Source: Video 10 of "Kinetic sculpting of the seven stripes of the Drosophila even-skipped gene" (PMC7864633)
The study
The authors film transcription of eve in single nuclei of living Drosophila melanogaster embryos and develop tools to describe transcriptional bursting over space and time.

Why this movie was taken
It is one of 11 high-magnification recordings used as raw data. The embryo carries a paternal BAC transgene with the whole eve locus, its coding region replaced by 24 MS2 stem loops plus the yellow gene. The mother supplies MCP-GFP (green), which binds the MS2 loops, so nascent transcripts at the transgene locus appear as green puncta; unbound MCP-GFP can give diffuse green. Histone-RFP (red) marks nuclei/chromatin. There is no experimental perturbation. Single panel: maximum projection of 21 planes 0.5 µm apart, 63x confocal, one stack every 16.8 s, covering a section of the anterior-posterior axis. The printed clock gives minutes of nuclear cycle 14 (nc14), 0.00 to 50.17; the paper's table lists a longer recording for this dataset. Scale bar 10 µm.

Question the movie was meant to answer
When and where along the imaged section is eve transcribed during nc14, and how does activity in individual nuclei change over time?

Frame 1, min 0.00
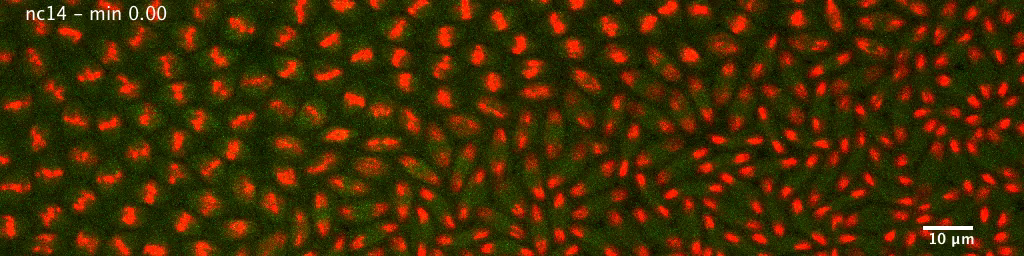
This is a syncytial *Drosophila* blastoderm, in which thousands of nuclei share one cytoplasm just beneath the embryo surface. The nuclei divide in near synchrony until the long interphase of nc14, when membranes enclose them as cells. During that interphase, maternal and gap transcription factors act through eve's separate enhancers to resolve broad expression into seven stripes. Here MCP-GFP binds MS2 loops in nascent RNA from the single paternal transgene, so a punctum reports polymerases currently transcribing eve at that locus, not accumulated mRNA or Eve protein. The recording can therefore show which nuclei fire, when, and how intermittently.

At clock zero the nuclei are still completing mitosis 13, and a mitotic wave crosses the section. At one end Histone-RFP marks compact metaphase plates, including most of those in the close-up; toward the scale-bar end, paired, smaller chromatin bars show that sister chromosomes have already separated in anaphase or telophase. Diffuse MCP-GFP is slightly enriched around plates and between separating sets, probably within the spindle region. I see no convincing eve puncta, as expected because mitotic chromosomes are generally transcriptionally silent. The later-dividing nuclei will probably enter interphase last, so onset times should be judged against this offset.

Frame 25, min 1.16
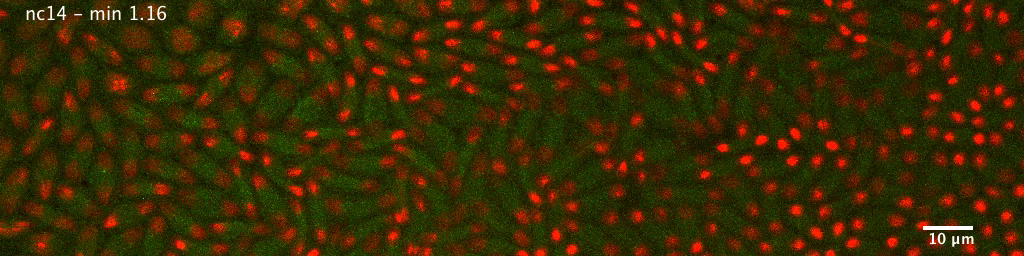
Anaphase sweeps through the remaining nuclei in about a minute as a slanted front. It moves from the scale-bar end toward the opposite end, and at any one position along the section the long edge nearest the scale bar divides roughly half a minute or more before the other edge. In the close-up, single metaphase plates broaden, split and become paired, spaced chromatin bars. By 1.16 min separated sets fill most of the section, and only a few broad, dim, apparently late masses remain at the far end. In other work on these embryos, Cdk1-linked waves coordinate this timing across the shared cytoplasm; locally, APC/C activation destroys securin and cyclin B, freeing separase to cut the cohesin holding sister chromatids together.

Elongated zones of diffuse MCP-GFP now lie between many sister sets, probably marking the spindle midzone that pushes them apart. Toward the scale-bar end, the chromatin is more compact and rounded, consistent with telophase, but I see no clearly swollen interphase nuclei. No convincing eve puncta have appeared: the locus is probably still silent in condensed chromatin, so clock zero precedes the start of interphase transcription.

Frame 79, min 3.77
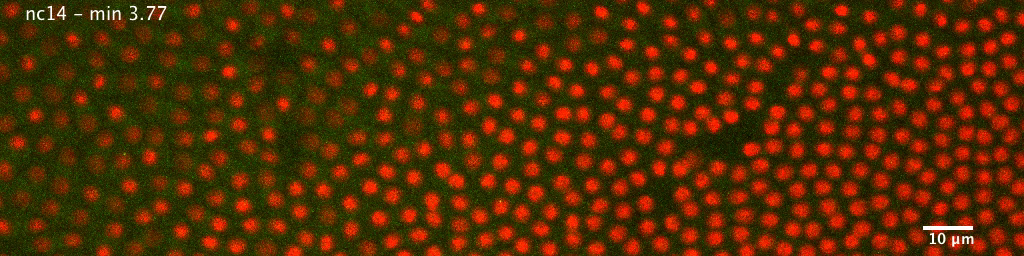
The sister chromosome sets leave mitosis and become the daughter nuclei of nc14, again first toward the scale-bar end and along the long edge nearest the scale bar. There, compact, uneven chromatin masses become rounder, larger disks that are more evenly spaced by 3.77 min, consistent with decondensation and nuclear envelope reassembly after Cdk1 activity falls. At the opposite end, the elongated MCP-GFP zones between sister sets persist beyond 2 min and are nearly gone by about 2.9 min, as expected if the spindle midzones disassemble. Nuclei there still look dimmer and less uniform, partly because they left mitosis later.

The even spacing probably reflects each nucleus's rebuilt microtubule array pushing against its neighbours' in the shared cytoplasm. Across the middle, Histone-RFP roughly doubles within the single 17-second step before 3.77 min. That is too abrupt for import of free histone alone, so nuclei coming into the imaged depth, or a change of focus, probably contributed.

Isolated specks of MCP-GFP mostly come and go. One, at the end farthest from the scale bar, is detectable at most time points from about 0.6 min, when it lay among chromosomes in mitosis, and it later accompanies one daughter nucleus. Because it predates interphase, it is probably a coat-protein particle, so eve transcription is not yet convincingly detectable.

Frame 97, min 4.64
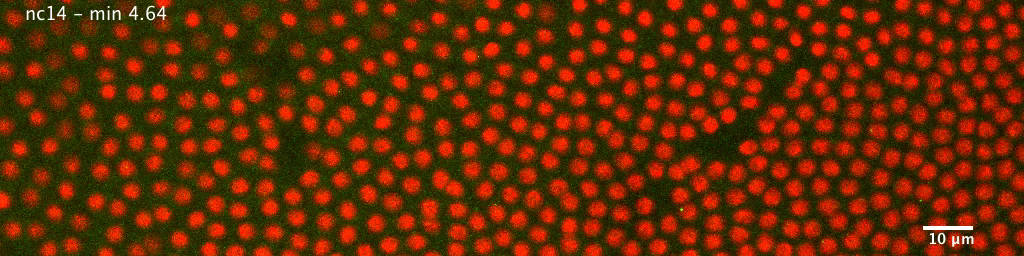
The daughter nuclei are settling into a uniform interphase layer, and the first credible sign of eve transcription appears. Away from the scale-bar end, nuclei that were broad and dim beside bright neighbours gain Histone-RFP signal and sharper outlines within a minute, although a few at the far edge still lag. Histone import probably contributes, but such unevenness between adjacent nuclei suggests that many were also rising into the imaged depth.

Near the nucleus-free gap, on the scale-bar side of the section, one MCP-GFP punctum stays at the edge of the same nucleus from about 4.06 min and brightens by 4.64 min. This is what polymerases loading onto the eve transgene should produce as MS2 loops accumulate on nascent RNA. A few fainter specks lie by other nuclei, some probably early loci, others noise. Firing is too sparse to show any spatial pattern, and most loci remain undetectable.

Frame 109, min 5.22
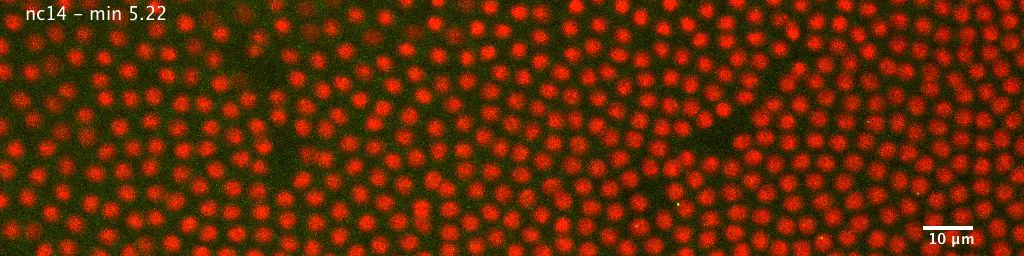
Transcription of the eve transgene is now probably under way in a handful of nuclei, all in the scale-bar half of the section. The MCP-GFP punctum near the nucleus-free gap persists beside the same nucleus, and at least two fainter ones closer to the scale bar also recur through 5.22 min, moving with their neighbouring nuclei. Such persistence favours polymerases on nascent RNA over noise. Elsewhere specks are transient or lie between nuclei, so most loci remain undetectable. The exception is one faint speck in a far-end nucleus, but it was already present during mitosis and is probably not nascent RNA.

Histone-RFP becomes softer and more mottled in many nuclei, especially toward the scale-bar end, consistent with chromatin spreading as interphase nuclei swell. That probably gives transcription factors and polymerase better access to the locus. Earlier mitotic exit could explain why firing begins on this side, but enhancer inputs that differ along the axis could too; so few active loci cannot distinguish them, and no stripe is apparent.

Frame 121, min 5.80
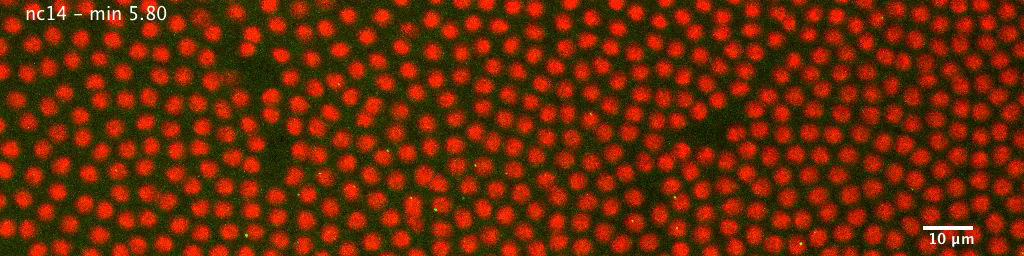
Transcription of the eve transgene is spreading from a few nuclei to a scattered set along the section. By 5.80 min about two dozen MCP-GFP puncta are detectable, and many now lie in the middle and in the half farther from the scale bar, which looked almost silent at 5.22 min. Several of these appear at 5.51 min and stay beside the same nuclei, so they are probably real loci loading polymerases. The punctum near the nucleus-free gap and some fainter earlier ones also persist. The newest have been seen only once and remain provisional.

The scale-bar side therefore leads by only about a minute, close to the mitotic offset, so nuclear age could explain much of the difference. Active loci are scattered with no stripe, probably the start of eve's broad early phase. They cluster along the section's long edge nearest the scale bar, which also left mitosis about half a minute or more ahead of the opposite edge, so nuclear age may contribute there too. Most nuclei, including those in the close-up, show no persistent punctum, while the previously dim nuclei at the far end now look more uniform.

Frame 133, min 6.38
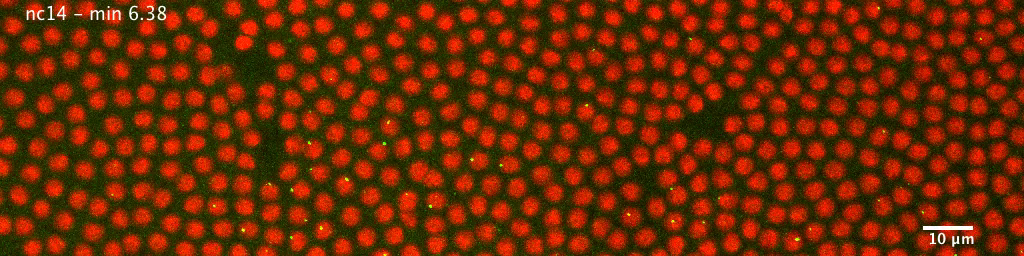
The eve transgene is being switched on in many more nuclei, and loci already active are loading more polymerase. Detectable MCP-GFP puncta rise from about two dozen to about forty-five. Several seen at 5.80 min remain beside the same nuclei and brighten by 6.38 min, as expected if further polymerases start behind those still elongating, adding nascent RNA. Onset is still staggered: neighbouring nuclei of similar age differ, probably because activator binding and promoter firing are stochastic in each nucleus. The close-up gains a punctum beside one nucleus, seen only once.

Active loci are now densest in the middle and just beyond it, away from the scale bar, still mostly along the same long edge. That edge leads by more than its head start in mitosis, so age alone does not explain it. The scale-bar end, which left mitosis first, has fewer active loci, which also argues that position-dependent enhancer input matters, although curvature could affect detection. The far end remains nearly silent, and no stripe is resolved.

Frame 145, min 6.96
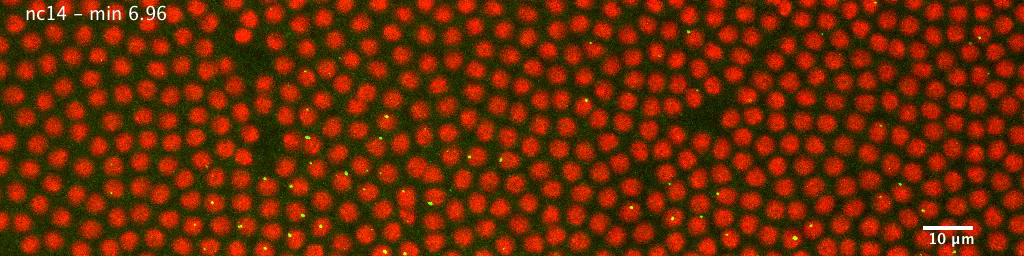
More nuclei are switching on the eve transgene, and most loci already active keep firing: MCP-GFP puncta rise from about forty-five to about sixty-five, and nearly all the brighter ones stay with their nuclei. Around the nucleus-poor gap in the half away from the scale bar, two faint loci strengthen over about half a minute, consistent with polymerases adding to the nascent RNA load. A nearby locus meanwhile dims, perhaps because initiation paused, though this is too brief to call the end of a burst. The brightest punctum there broadens, possibly because replicated sister loci are separating slightly or because the locus moved during the scan.

Recruitment is mostly infill: new puncta appear among active nuclei just beyond the middle, and a few extend further from the scale bar. The far end remains sparse. This persistent unevenness supports position-dependent enhancer input, probably combined with stochastic onset between neighbours, but no stripe is resolved.

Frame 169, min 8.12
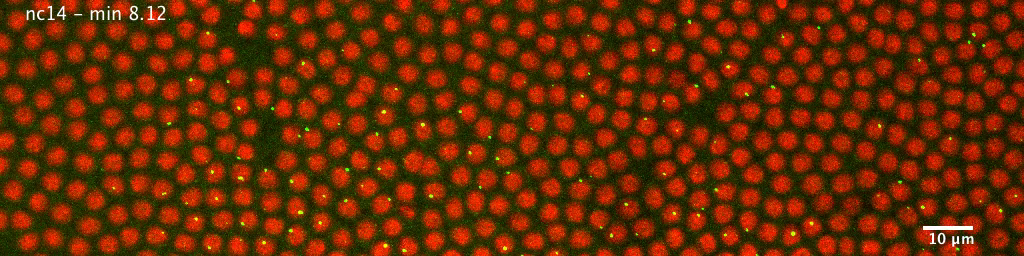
The eve transgene continues to switch on across the section: MCP-GFP puncta nearly double, from about sixty-five to about 120 in little more than a minute, and individual loci now show distinct ramps. Around the nucleus-poor gap, several previously silent nuclei gain faint puncta between 7.25 and 7.54 min that persist and mostly strengthen by 8.12 min. Rapid initiation probably adds polymerases faster than finished transcripts leave the gene. Meanwhile, two weak loci in the same group fade and vanish by 7.83 min, as expected if initiation paused and the few loaded polymerases ran off. Neighbours thus change in opposite directions, suggesting promoter switching at each locus, although dim puncta could also slip below detection. The brightest punctum is compact again, so locus motion explains its earlier broadening better than sister separation.

New loci now appear away from the long edge nearest the scale bar, so its early excess probably reflected onset timing more than a lasting difference. The far end stays nearly silent, and no stripe is resolved.

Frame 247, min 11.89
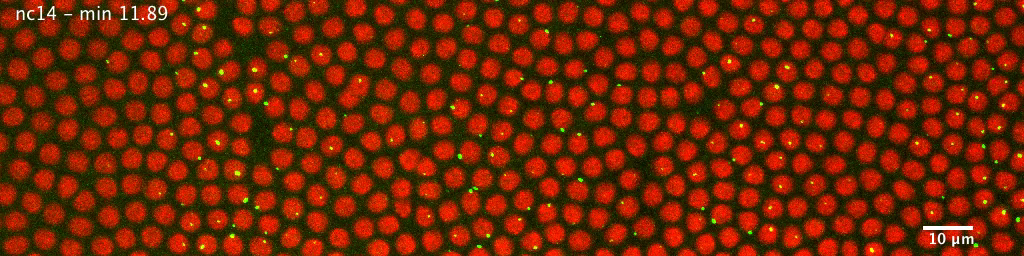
The eve transgene's activity is both spreading and being redistributed along the section. MCP-GFP puncta increase from about 120 to about 170, but unevenly. Active nuclei near the scale-bar end roughly double between 8.1 and 10.7 min, so their earlier scarcity was largely late onset rather than lasting weak input. A group beside the nucleus-poor gap becomes brighter and denser, suggesting heavier polymerase loading, while puncta between that group and the middle thin out and dim. This may be early refinement as gap repressors accumulate, but staggered bursts could also produce it, and no clean stripe is resolved.

At the far end, the close-up's one clear locus weakens and vanishes between 8.70 and 9.86 min. That is fast enough for loaded polymerases to run off after initiation stops. Its neighbours stay almost silent despite well-formed nuclei, arguing against simple delay and for weak activation or repression there. Nuclear profiles also grow, from about 9 to 11 square micrometres, consistent with continued interphase swelling.

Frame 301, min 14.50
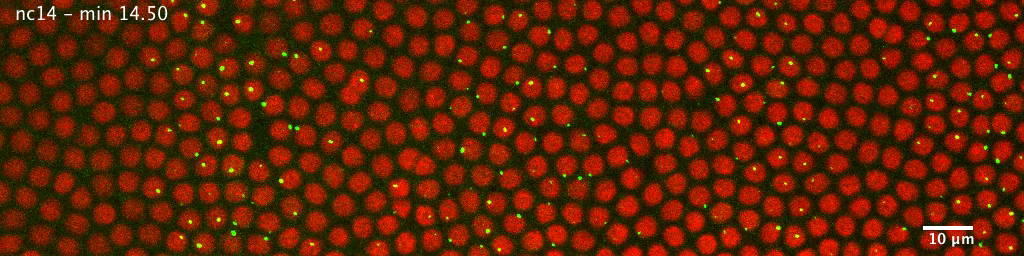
The embryo is holding eve transcription near its highest level while active loci become more unevenly distributed. About 180 MCP-GFP puncta are present, in roughly four of every ten nuclei. They are denser beside the nucleus-poor gap, in a broad middle zone, and in two zones toward the scale bar, with sparser nuclei between. These may be stripe precursors shaped by gap repressors, but their edges are ragged and bursting could still blur or mimic them.

The group beside the gap stays bright, so its polymerase loading is sustained over minutes. On the gap's scale-bar side, one locus that had gone silent at about 10.4 min fires again from about 12.5 and matches a bright neighbour by 13.6. The two puncta lie beside adjoining nuclei and both were active before the pause, so this is renewed bursting in one nucleus rather than sister loci separating.

Far-end nuclei stay almost silent. The weak speck that flickers in one of them near 13.9 min is probably the particle seen there since mitosis, so it is poor evidence for rare firing. Histone-RFP steps down over the whole section at about 13 and 14.5 min, most at the far end, which suggests refocusing or a depth shift rather than chromatin change. Those nuclei were also nearly silent when bright at 12.76 min, so depth alone does not explain their inactivity.

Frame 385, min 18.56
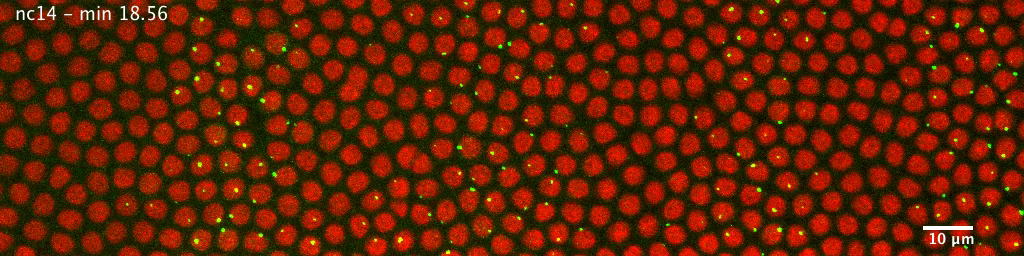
The eve transgene is settling into coarse bands: total activity stays similar, but nuclei between the active zones are falling silent. Loci stay active beside the nucleus-poor gap, through the middle and in two zones toward the scale bar. Between the gap group and the middle, and just beyond the middle, MCP-GFP puncta become sparser, including a short row that disappears by 18.56 min. Gap repressors are probably stopping initiation there while loaded polymerases run off. Recurrence in the same zones makes chance bursting a weaker explanation, but edges remain ragged.

In the close-up, one locus is absent at 15.66 min, bright at 16.53, and still active but weaker at 18.56. This burst-like rise and decline occurs in a nucleus near the gap-side band, so it may mark that band's irregular margin. Its neighbours regain Histone-RFP signal yet stay silent, strengthening the case for weak activation or repression rather than poor detection.

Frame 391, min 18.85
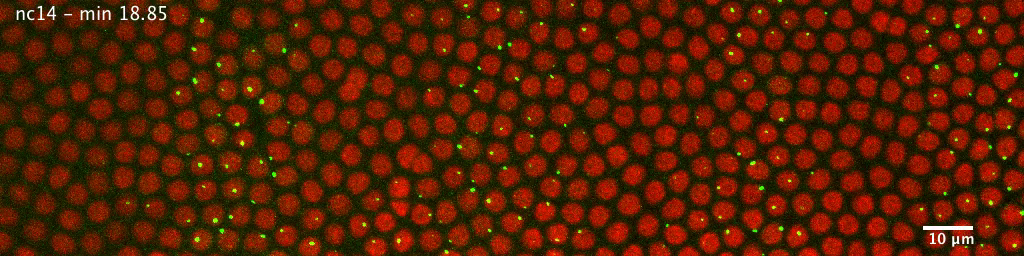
The coarse bands of eve transcription hold over this single 17-second step, with active loci still beside the nucleus-poor gap, through the middle and in the zones toward the scale bar. Little change is expected. At elongation rates measured in other work, a polymerase covers well under 1 kb in this time, so a heavily loaded locus cannot empty through run-off.

In the close-up, the one active locus stays on in the same nucleus, so its burst-like activity continues. Its MCP-GFP punctum now looks elongated with two lobes; replicated sister loci could be separating, but movement during the scan is at least as likely. A faint speck in another nucleus is too weak to call firing.

Histone-RFP drops in this one step over the whole section, by about a quarter at the far end and an eighth at the scale-bar end. That is too fast and too widespread for chromatin change, so refocusing or a shift of the embryo in depth is likely. The number of detectable puncta hardly changes, so transcription is still being detected, although silence at the far end is slightly less secure in this frame.

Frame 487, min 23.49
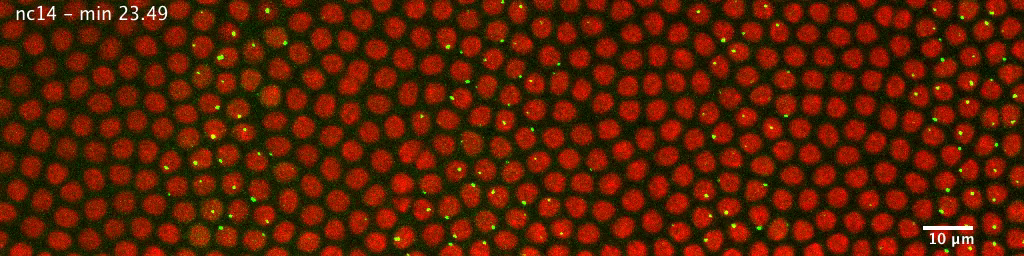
Eve transcription is resolving into four recognizable, still ragged stripes as nuclei between them shut off. The study's own stripe-coloured rendering of this embryo identifies them as stripes 1 to 4, with stripe 1 beside the nucleus-poor gap, so the silent far end lies in the head and the scale-bar end is posterior. Their centres are about 45 to 50 µm apart, some nine or ten nuclei, so chance bursting no longer explains the pattern well.

Active nuclei fall from about 173 to 150, mostly by losing loci on posterior flanks: ten in stripe 1 and twelve in stripe 3. A typical locus there is bright near 18 min, weak by 19.4 and gone by 20.3. Gap repressors probably block new initiation while remaining polymerases run off. Stripe 4 does the reverse at its anterior edge, where seven nuclei switch on, so each stripe is being carved from moving boundaries rather than simply trimmed. At other margins, silent loci become detectable near 21 min and brighten over the next minute or two. Edges are therefore still bursting, with repression probably reducing the odds of firing rather than locking every locus off at once.

Histone-RFP partly recovers at the far end by 21.17 min, yet its nuclei remain almost silent, as expected for head nuclei in front of stripe 1.

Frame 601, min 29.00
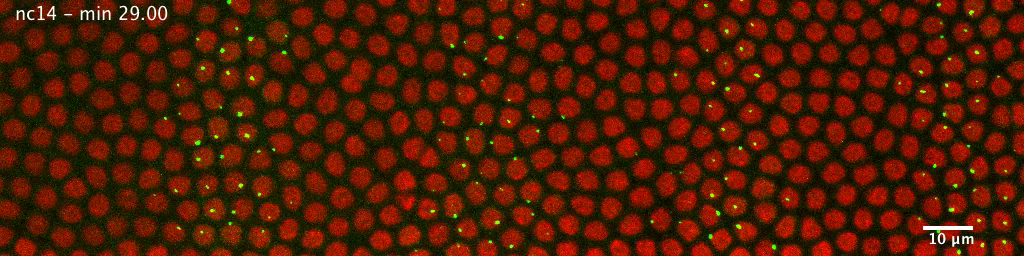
The four stripes of eve transcription persist, but the nuclei that compose them are changing. Stripes 3 and 4, followed nucleus by nucleus, move anteriorly by roughly 3 to 4 µm, while nearly all nuclei between stripes remain silent.

In stripe 4, about twenty core nuclei stay active almost throughout, so polymerase loading there is sustained or bursts recur before the gene empties. On its posterior flank, one locus fades from about 25 min and is gone by 26.97, and seven are lost in all. On its anterior flank, silent loci switch on, one becoming clear by 26.10 and bright by 29.00. Stripe 3 gains seven loci anteriorly and loses seven posteriorly, and stripe 1 changes the same way with five each. Stripe 2 mainly thins behind, with eight posterior losses.

Nuclei move less than 2 µm in this interval, and posteriorly, so tissue movement cannot produce the shift. Gap repressor boundaries probably advance anteriorly, shutting off the rear of each stripe and releasing its front. In fixed embryos, expression likewise flowed anteriorly across nuclei for every border measured (PMC1794437).

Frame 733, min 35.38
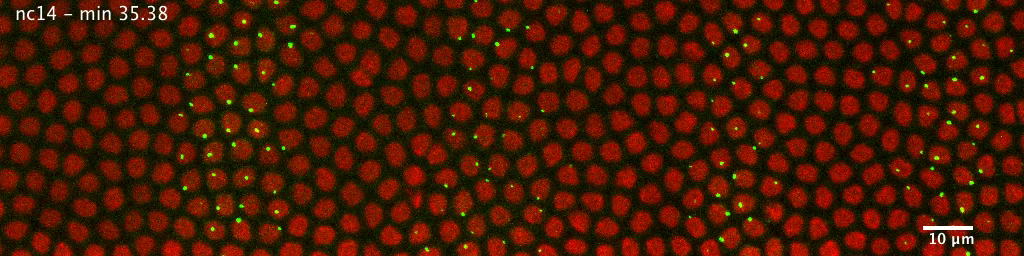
The embryo is maintaining the four eve stripes and sharpening them unevenly, without adding new ones. Stripe 1 is now the most complete, with bright MCP-GFP puncta beside most of its nuclei throughout, so polymerase loading is sustained or bursts recur quickly. Stripe 2 stays weaker and thins on its posterior flank, while stripe 3 loses stray loci at its edges. Gap repression and, at this stage, autoregulation by Eve protein from the normal gene copies probably both contribute.

Nuclei at the head end drift about 3 µm toward the stripes, less than one nuclear spacing, and stripe 1 moves with them, so its displacement is largely tissue movement. Stripe 4 instead keeps moving anteriorly across its nuclei, by about 3 to 4 µm against a slight posterior drift. Four loci switch on at its front and six go off behind. Stripe 2 shifts about half as far, mostly through posterior loss, and stripes 1 and 3 hold their places, so the boundaries do not all move together.

The close-up nuclei remain silent despite steady Histone-RFP; one faint speck at 32.19 min does not persist. Eve is evidently kept off here.

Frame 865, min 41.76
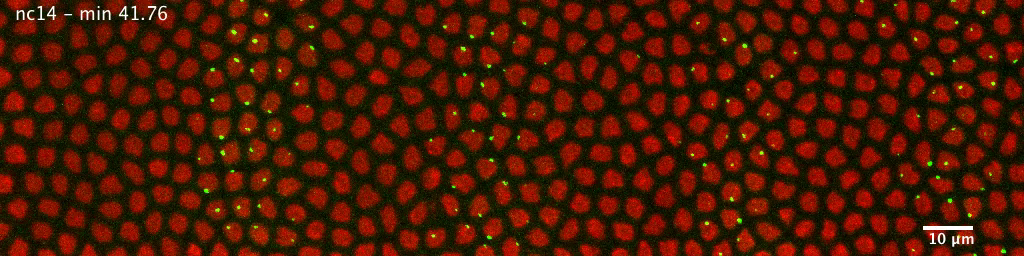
The embryo keeps its four eve stripes while individual stripes trade strength. Stripe 2's core regains bright MCP-GFP puncta between about 37 and 41 min, so its earlier weakness was not a lasting decline. Stripe 3 keeps similar numbers of active nuclei but their puncta become somewhat dimmer. Bursting that continues within the stripes probably explains both. The close-up nuclei remain off, with only single-frame specks.

By 41.76 min nuclei are about 5% smaller in cross-section and more angular. They are probably elongating perpendicular to the surface as membranes enclose them during cellularization, although a change in imaged depth could contribute.

Head-end nuclei drift almost 5 µm toward the stripes, approaching one nuclear spacing, and stripe 1 moves with them. The drift tapers to about 2 µm at the posterior end, so the layer is probably compressing along the axis or shifting across the curved surface. Live imaging of other embryos showed nuclei flowing from both poles toward the middle before gastrulation (PMC1794437). Relative to nuclei, stripes 2 and 3 move about 2 µm anteriorly, gaining loci in front and losing more behind. In this part of the embryo, tissue flow therefore largely hides the pattern's own anterior shift.

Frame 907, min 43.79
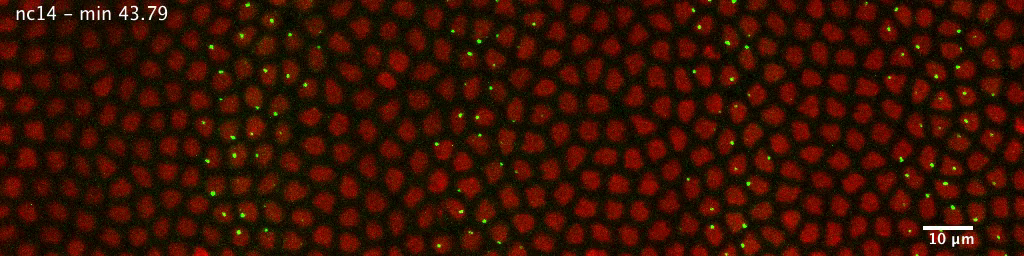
The embryo keeps its four eve stripes, and the main change is that stripe 2 is losing its rear. Between about 41 and 44 min nine loci on its posterior flank go off, none in front of its centre do, and three switch on there. The stripe's centre thus moves about 3 µm anteriorly across its nuclei, probably because a repressor boundary reaches the rear rows and loaded polymerases run off. Stripe 3 moves the same way but less. Loci in stripes 1 and 4 mostly stay active, so polymerase loading there persists or resumes before the gene empties.

Head-end nuclei drift about 2 µm further toward the stripes, and stripe 1 moves with its nuclei, so its displacement is tissue movement. From about 42.3 min Histone-RFP and the MCP-GFP background dim together over the whole section, so this reflects imaging or depth rather than chromatin. Head-end nuclei remain silent, as they were when bright.

Nuclei in stripe 1 carry more diffuse MCP-GFP than their silent neighbours. This could be coat protein held on finished MS2 transcripts before export, but out-of-focus signal could contribute.

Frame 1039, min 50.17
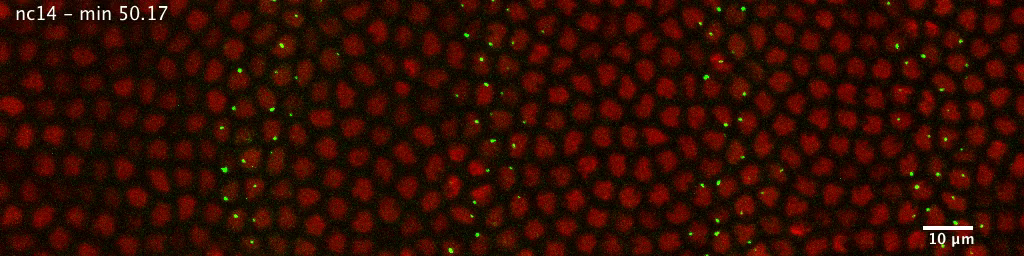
The embryo ends the movie with the same four eve stripes, but stripes 1 and 4 are thinning. Active nuclei fall from about 35 to 25 in stripe 1 and from 34 to 20 in stripe 4, while stripes 2 and 3 hold near 30 and 25. Both losses are mainly posterior. In stripe 4 the central and rear rows go almost silent while rows further forward stay active, so its centre moves about 4 to 5 µm anteriorly. Promoters there probably stop initiating as a repressor boundary passes, allowing loaded polymerases to run off. Stripe 1 nuclei remain richer in diffuse MCP-GFP than their silent neighbours, which would fit finished transcripts outlasting the bursts that made them.

Head-end nuclei drift almost 4 µm further toward the stripes, and stripe 1 again moves with them. Histone-RFP becomes uneven at the head end and within stripe 1, with dim nuclei beside bright ones, probably because they lie at different depths. That could account for part of stripe 1's loss. In other embryos the cephalic furrow forms at this head–trunk boundary, from cells where Eve overlaps Buttonhead (PMC12527948). Early gastrulation movements may therefore contribute, but no furrow is visible. The close-up nuclei show only isolated specks, giving no sign of renewed eve transcription.

